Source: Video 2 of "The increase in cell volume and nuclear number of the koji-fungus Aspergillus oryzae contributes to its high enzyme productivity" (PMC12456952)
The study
The authors examine nuclear number and cell volume in the multinucleate hyphae of A. oryzae, a filamentous fungus used in Japanese fermentation. They compare strains and species, use live imaging, gene expression and genetics, and ask whether these traits relate to enzyme secretion.

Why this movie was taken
It is part of the basic time-lapse description of living hyphae. The strain is A. oryzae RIB40 expressing H2B-GFP, a GFP-tagged histone that marks nuclei (green). The grey background showing hyphal outlines appears to be a transmitted-light image, though the paper does not say so for this movie. There is a single panel; straight brightness edges in the background suggest joined image tiles. General methods give an inverted epifluorescence microscope with the stage at 30°C; whether this field was in a microfluidic device is not stated. The printed clock gives elapsed minutes, from 0 to 1020 min. Scale bar 20 µm.

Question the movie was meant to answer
How do hyphae grow through this field over time, and what are the width and nuclear content of each hypha and where does it arise?

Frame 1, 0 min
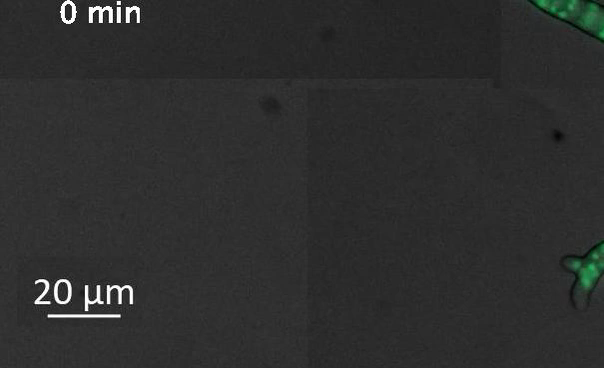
Aspergillus oryzae grows as hyphae, walled tubes that extend only at their tips. In filamentous fungi generally, motors carry secretory vesicles along the cytoskeleton to the apex, where they deliver membrane and wall-building enzymes, and turgor helps drive the tip forward. Septa divide the tube into compartments, each holding many nuclei in shared cytoplasm, and new tips arise by lateral branching or by splitting of an apex. Nuclear number therefore depends on mitosis and on how nuclei are transported into each new branch. Here H2B-GFP marks chromatin, so each bright spot should be a nucleus or a cluster of them, while the transmitted image outlines the wall. The movie can show whether hyphae entering this space differ in width and nuclear content, and which parent each comes from.

At the start the colony has barely reached the field. One hypha, very roughly 7 µm wide, crosses a corner and carries several nuclei amid diffuse signal. A second ends in two short, diverging lobes, suggesting recent apical splitting or a branch close to the tip. Its nuclei crowd behind the fork, whereas the end of the longer lobe is nearly free of signal, consistent with an apex kept clear of nuclei. One frame cannot show whether either lobe is growing.

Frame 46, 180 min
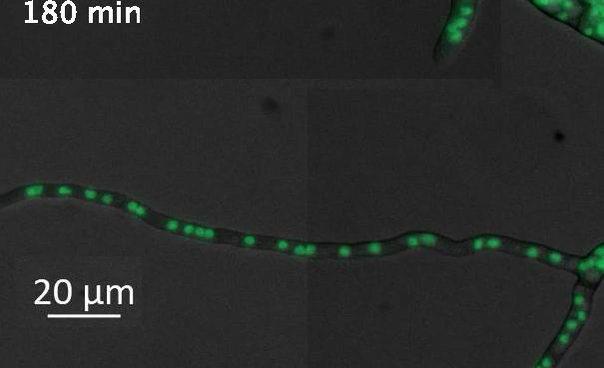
Both lobes of the fork have become leading hyphae, which answers whether they were growing. The shorter lobe's tip advanced about 30 µm in the first hour, roughly 60 µm in the second, and then left the field. This acceleration probably reflects a growing supply of vesicles and cytoplasm from the hypha behind it. The new tube is only about 4 µm wide, and its nuclei, about half a dozen at 60 min and some 20 or more by 180 min, run mostly in single file. The apical 10 µm or so stays nuclear-free while the tip is in view, so nuclei follow at a distance. Between 120 and 180 min the part near the fork becomes sparser, suggesting forward transport outpaces replacement there; mitosis may also contribute, but hourly frames cannot separate the two.

The colony is also starting to partition. The longer lobe's tube clears its nuclei just past the fork by 120 min, and by 180 min a dark cross-line, almost certainly a septum, lies there. A septum also crosses the corner hypha by 120 min, and the compartment beyond it is now much brighter than the one before it, so the two differ in nuclear content or free GFP.

A separate, wider hypha, about 7 µm, has entered with clustered nuclei behind its tapered tip; its parent is out of view.

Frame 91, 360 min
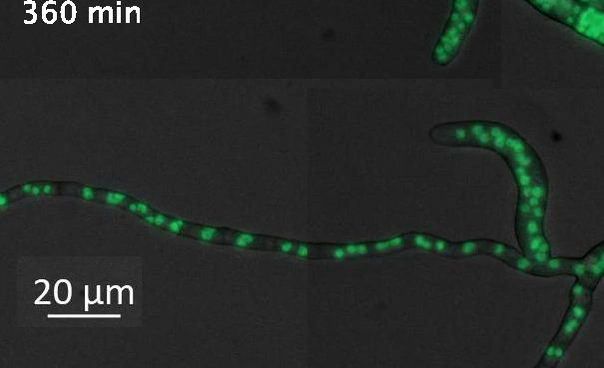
The thin leading hypha has made a lateral branch wider than itself. About 13 µm out from the fork, its wall bulges slightly beside a nucleus at 240 min. By 300 min the branch is about 20 µm long, and by 360 min roughly 55 µm, curving as it extends. It is about 7-8 µm wide behind a narrower tip, against 4-5 µm for its parent, so width is not simply inherited. A new polarity site probably focused secretion there and softened the wall.

Nuclei enter early: they crowd side by side by 300 min and number some 20 or more by 360 min, again leaving the apex clear. The parent keeps its row of nuclei, so its own stock was not simply drained; mitosis, supply from behind, or both must replace them. Meanwhile the parent is being cut into compartments: cross-lines, almost certainly septa, appear by 240, 300 and 360 min, roughly 35-40 µm apart. The branch draws on the stretch nearest the fork.

The separate wide hypha has stopped advancing, and by 240 min nuclei have filled its formerly clear apex. This suggests that the nuclear-free zone depends on active tip growth. The corner hypha's brighter compartment is a nearly continuous mass. Crowded nuclei could give this, but so could H2B-GFP released into vacuoles, which happens in old A. oryzae cells when whole nuclei are degraded by autophagy (PMC3004950).

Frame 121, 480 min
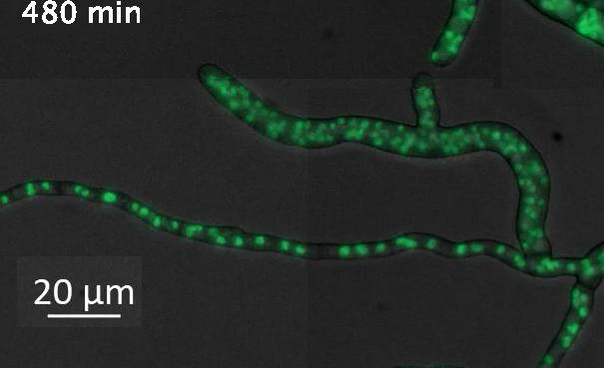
The wide branch is now taking up most of the growth and nuclei in view. Its apex advanced about 30 µm in the first hour and 35 µm in the second, while its shaft stayed about 8-9 µm wide. Its nuclei rise from 20 or more to many tens, lying several abreast, while the 4-5 µm parent still carries roughly a single file. Mitosis within the branch probably contributes alongside supply through the parent, since the nuclei now look smaller and more numerous, but no division is caught.

The branch has also made its own lateral. At 420 min this was a 5 µm bud without nuclei, although nuclei crowded at its base; by 480 min it is about 15 µm long and nucleated to near its tip. Wall outgrowth thus precedes nuclear entry here.

Nuclei now approach the main apex, where about 9 µm was clear at 420 min. If the clear zone depends on growth, this tip may be slowing. The stalled wide hypha remains still, and a slight swelling on the thin parent may be another branch site.

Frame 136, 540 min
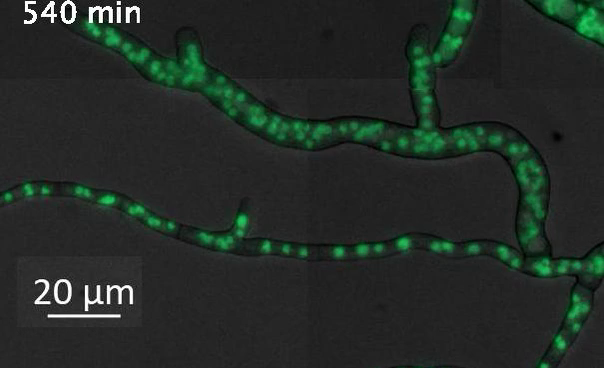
The wide branch is still its colony's strongest exploratory hypha: its apex advanced at least about 35 µm this hour, so my suggestion that this tip was slowing was wrong. Nuclei kept pace, although the new stretch is only about 6 µm wide and less crowded than the shaft behind it.

Growth is also being split among more tips. Close to where the apex stood an hour ago, a new branch about 10 µm long has formed, with nuclei packed at its base but not at its end. It could be a subapical lateral or a split tip. The first lateral gained about 13 µm and now lies against the stalled wide hypha's tip; contact is visible, fusion is not.

The swelling on the thin parent was indeed a branch site. Its outgrowth is about 9 µm long and only 3 µm wide, and already holds nuclei, so one parent makes both wide and narrow branches. It arises inside a compartment bounded by septa roughly 16 µm distal and 22 µm proximal to it, so a tube already walled off can still branch.

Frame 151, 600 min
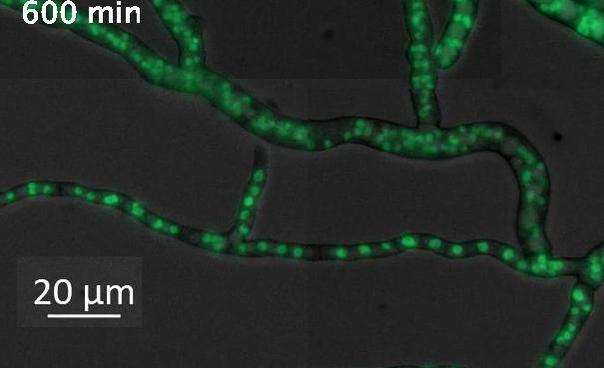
The colony is now driving several branches at once, and they differ in width and nuclear load according to where they arise. The branch near the wide hypha's former apex has extended at least 15 µm, out of view, at about 7 µm wide with nuclei lying abreast. The thin parent's branch has grown from about 10 to 25 µm but stays 3-4 µm wide, with about five nuclei in single file behind a clear tip of roughly 7 µm. Its parent segment, probably bounded by septa on either side, keeps a similar number of nuclei, so mitosis or passage through septal pores probably replaced those that entered.

The first lateral has grown past the stalled hypha, whose rounded tip remains separate, so their contact shows no sign of fusion.

In the wide hypha, nuclei have bunched, leaving sparse stretches. In its oldest part, from the base round the bend, large rounded clear bodies up to several micrometres across now fill the gaps; these are almost certainly vacuoles pushing nuclei aside as the tube matures. The sparse stretch farther along looks smooth and lacks such bodies, so nuclei there must have been moved away by something else, perhaps cytoplasmic flow or local clearance.

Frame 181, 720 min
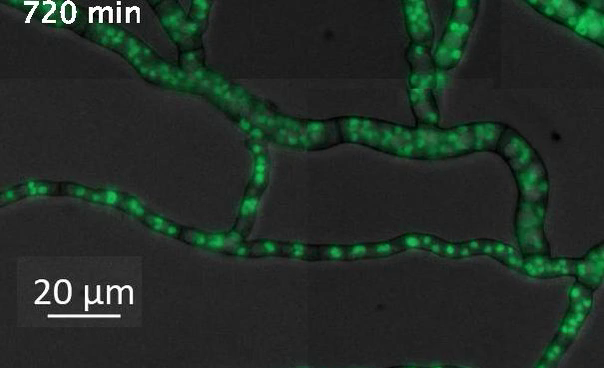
The colony is partitioning its wide hypha and that hypha's branches. By 660 min two dark cross-lines, almost certainly new septa, bound a stretch about 45 µm long; one lies in the smooth gap that was sparse in nuclei at 600 min, so that gap was probably clearance for a septum. By the same time a cross-line marks the base of the first lateral, and by 720 min another crosses this lateral beside the stalled tip. A further one marks the base of the branch near the former apex, which has itself forked. In other filamentous ascomycetes a contractile actin ring builds the septum and leaves a pore; no pore is resolved here.

Mitosis now has better support: in the thin parent near the wide branch's base, about five large nuclei become roughly nine smaller ones, while nuclei farther along stay large. Division is therefore probably local, not colony-wide. No septum is visible between the two groups, so a cross-wall need not mark the limit.

The narrow branch reached the wide hypha by 660 min and nuclei filled its tip. By 720 min nuclei lie along the wide hypha's flank, so the branch has either fused or turned to grow along or across it. The stalled hypha's tip shows new signal against the lateral; regrowth, overlap or fusion are all possible.

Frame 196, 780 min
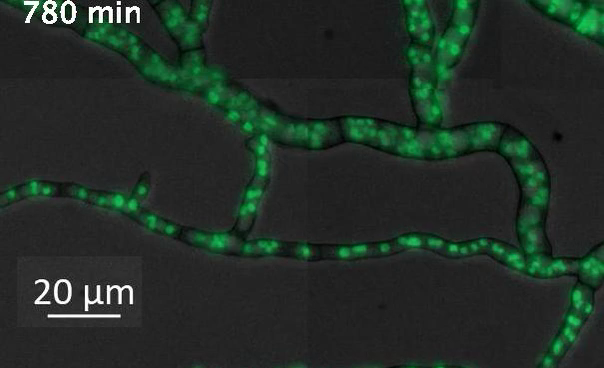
The colony is still opening new growth sites in its older tubes, behind the leading tips. On the thin parent, between two probable septa, a lateral about 8 µm long and 3 µm wide has appeared within the hour. It already holds a nucleus, with another at its base and a clear tip of about 3-4 µm. A compartment closed off from the tip by at least one septum can evidently still set up polarity and share out a small nuclear stock.

The older narrow branch now looks more like a hypha growing along the wide one: its line of sharp nuclei has moved up to about 10 µm farther along that flank. Nuclei entering after fusion could look similar, but would probably mix with the wide hypha's own. Signal from the once-stalled hypha likewise reaches some 10 µm down beside the lateral, almost to its base, so its tip has probably resumed growth. Neither contact proves or excludes fusion.

The wide hypha's septa and width are unchanged, so its shaft is not enlarging.

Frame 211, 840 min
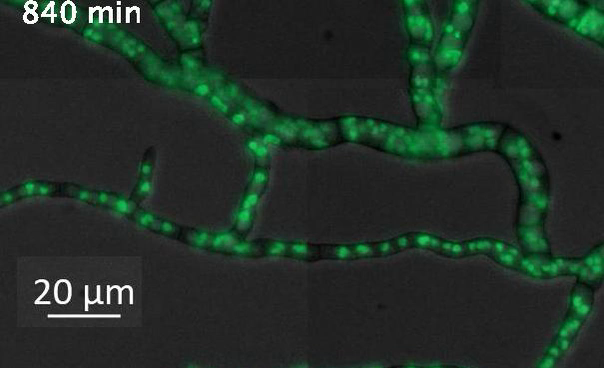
The stalled hypha's renewed outgrowth appears to have reached the wide hypha. Signal beside the first lateral now runs down to its base, and the wide hypha brightens and blurs just at that crossing while its neighbouring stretch stays sharp; the clear vacuole seen there an hour ago is veiled. A tube passing over or under the wide hypha explains this best, although fresh growth from the wide hypha's upper or lower face could look the same.

The young lateral on the thin parent is still growing slowly, with a nuclear supply to match its size. It has lengthened from about 8 to 15 µm at an unchanged 3 µm width, roughly a fifth of the hourly advance the wide branch made earlier. It now holds two nuclei in single file behind about 5 µm of clear tip. The nucleus that sat at its base has probably moved in, although division of the first could give the same count. Nuclei remain in the parent on both sides of the base, so the branch has not drained its source.

In the older narrow branch, nuclei have separated near the wide hypha, and a dark line crosses the gap, possibly a new septum behind the contact. Sharp nuclei still line the wide hypha's flank, a few micrometres farther along, one of them rod-shaped as if being transported. This still favours growth alongside but does not exclude fusion.

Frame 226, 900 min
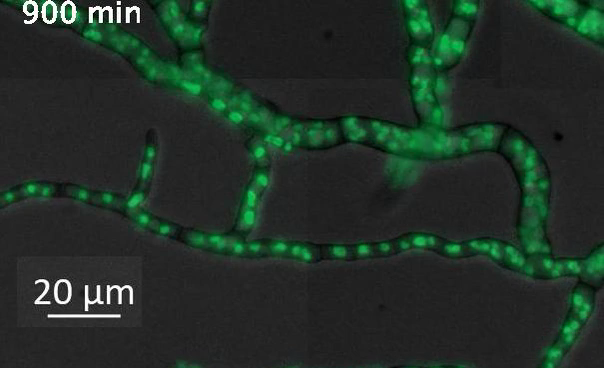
A hypha has emerged on the far flank of the wide hypha, opposite the first lateral. Its blurred signal fills roughly the first 10 µm and a dark, nuclear-free end continues about as far, so nuclei again trail a growing tip. The likeliest source is the once-stalled hypha, whose renewed outgrowth ran down beside the lateral and reached this crossing an hour ago. The new tube continues that line, lies at another depth, and the wide hypha's wall stays sharp and unbroken where it appears, as expected for a tube passing over or under. A branch from the upper or lower face of the wide hypha's septum-bounded compartment is less likely but not excluded.

The young lateral on the thin parent is far slower, gaining about 5 µm to reach roughly 20 µm. Two nuclei follow its clear tip, and a rod-shaped third lies angled into its base, where a parent nucleus sat before. This is probably nuclear entry by transport rather than division.

At the older narrow branch's contact, sharp nuclei now lie along the wide hypha in both directions. Growth alongside would therefore require a forked tip; fusion becomes more plausible but remains unproven, as no open passage is resolved.

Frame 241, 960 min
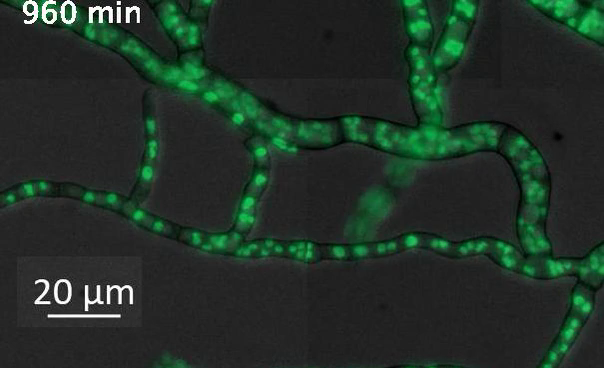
One compartment of the thin parent has doubled its nuclei within the hour. Between the two septa that flank the older narrow branch, about eight nuclei at 900 min become about sixteen, small and crowded in the half toward the fork, while the neighbouring compartment on each side keeps four or five large ones near the shared septum. This is the movie's clearest sign of mitosis, and it fits division within one compartment: A. oryzae tip compartments elsewhere divide their nuclei within about 5 min (PMC7275602). Paired bars beside the septum resemble separating chromatin, but lie on a tile join and could be an artefact.

The blurred hypha crossing the wide one is growing quickly. Signal now runs about 24 µm along the path of last hour's dark, nuclear-free end, to where it meets or crosses the thin parent at another depth. A dark curved edge now runs across the wide hypha in line with it, which further favours a passing tube over a lateral.

The young lateral has accelerated, gaining roughly 11 µm to reach about 30 µm at unchanged width. The rod-shaped nucleus has left its base, supporting entry by transport. About four nuclei now follow a clear tip of about 8 µm, so one more entered or one divided. Fusion remains unresolved.

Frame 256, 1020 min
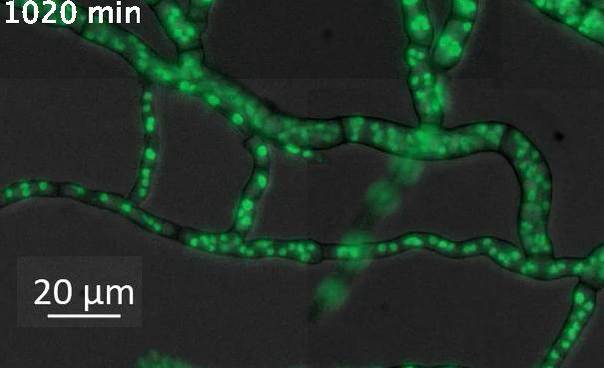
The blurred hypha has crossed the thin parent and grown on as a fast explorer. Its signal now reaches about 20 µm beyond the crossing, ahead of a short dark tip, and neither tube is deflected, so they probably pass at different depths without fusing, as it seems to have done at the wide hypha. Its nuclei lie in separated clumps, suggesting that it is elongating faster than nuclei fill it.

In the thin parent, the dividing compartment is now packed with small nuclei along its whole length, on both sides of the older narrow branch. That branch's own few nuclei stay large, as do those just beyond the septum at each end, so the mitotic round looks confined to one compartment.

The young lateral has now reached the wide hypha. Its nuclei rise from about four to seven, some smaller, which fits local mitosis with or without further entry. They have moved into much of the formerly clear tip, as when earlier tips met another hypha.

Beside the wide hypha, sharp nuclei now lead a faint tip that pulls away from its wall. My lean toward fusion at the older narrow branch therefore weakens: growth alongside, with a forked tip, fits better.

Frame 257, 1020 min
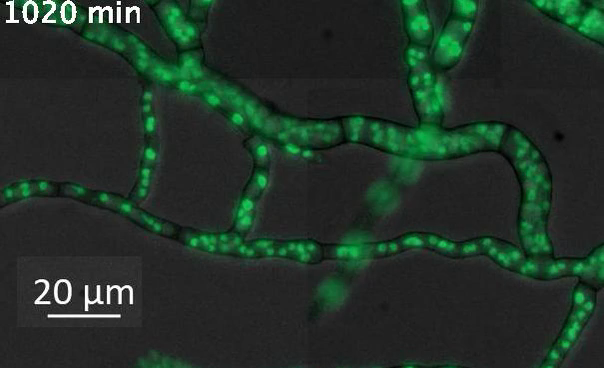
The colony shows no further change: the clock still reads 1020 min, and every tip, septum and nucleus is where it was, so this repeats the final time point and does not show that growth stopped.

The end state does address the movie's question. One thin hypha, about 4-5 µm wide, produced both a wide branch of 8-9 µm with nuclei several abreast and narrow laterals of 3-4 µm with nuclei mostly in single file. Width and nuclear load therefore go together here, but neither is simply inherited from the parent. Each new branch site probably sets its own tip size through local secretion and wall building, while transport and local mitosis stock it with nuclei. Which of these limits the other cannot be told from this movie, and fusion at the narrow branches' contacts remains unproven.

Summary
Polarized growth at many tips, nuclear supply and septation built this network. At 0 min, a short forked hypha lay at the field edge. By 180 min, its shorter lobe was a 4-5 µm leading hypha with nuclei mostly in single file; probable septa cut it into compartments roughly 35-40 µm long from 240 min. Between 240 and 360 min, it made a lateral 7-8 µm wide. By 480 min, the lateral was 8-9 µm wide and held many tens of nuclei, several abreast. Its first bud lengthened before nuclei entered (420-480 min). From 540 min, the thin parent's walled-off compartments also made narrow laterals, 3-4 µm wide. Vacuoles spread through the wide hypha's base by 600 min, and septa divided it by 660 min. The stalled hypha apparently resumed growth (720-780 min), crossed the wide hypha by 900 min and the thin parent by 1020 min at another depth. Nuclei usually stayed behind growing tips. No division figure was caught clearly, but one compartment of the thin parent doubled from about eight to sixteen nuclei between 900 and 960 min, so mitosis as well as transport supplies nuclei.

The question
The movie answers this partly. Origins are clear for branches born in view: the fork at 0 min, the wide lateral at 240-360 min, and the narrow laterals at 540 and 780 min. The 480 and 1020 min frames show that one thin parent makes both wide and narrow branches, and that wide tubes carry nuclei abreast and narrow ones mostly single file. Width and nuclear content therefore go together but are not simply inherited; a similar correlation is known in A. oryzae (PMC7275602). The corner hypha and the once-stalled hypha have parents out of view, and the late blurred hypha probably comes from the stalled one, though a branch from the wide hypha's upper or lower face is not excluded. Nuclei in wide tubes are too crowded and blurred to count, so density per volume is not established, nor is which trait drives the other.

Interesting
1. The nuclear-free apex may depend on active growth. It filled when one hypha stalled (240 min) and shrank or filled when narrow tips met the wide hypha (660, 1020 min). I am moderately sure; faster imaging while tip growth is reversibly halted, with microtubules labelled, would test it.

2. Mitosis is probably local, and septa may confine it. At 960-1020 min one septum-bounded compartment filled with small nuclei while its neighbours and the attached narrow branch kept a few large ones. At 720 min, however, small and large nuclei lay in one stretch with no visible septum between them, so cross-walls may not be the only limit. I am fairly sure that division was local, less so that septa confine it; minute-scale imaging with a mitotic marker, in wild type and septation mutants, would test both.

3. Both narrow laterals reached the wide hypha, and one apparently grew along its flank after contact. This could be attraction, surface guidance or chance, and fusion remains possible. My confidence in attraction is low. Many encounters could be compared with random paths and with fusion-deficient mutants, while photoactivating a cytoplasmic protein would reveal any continuity.

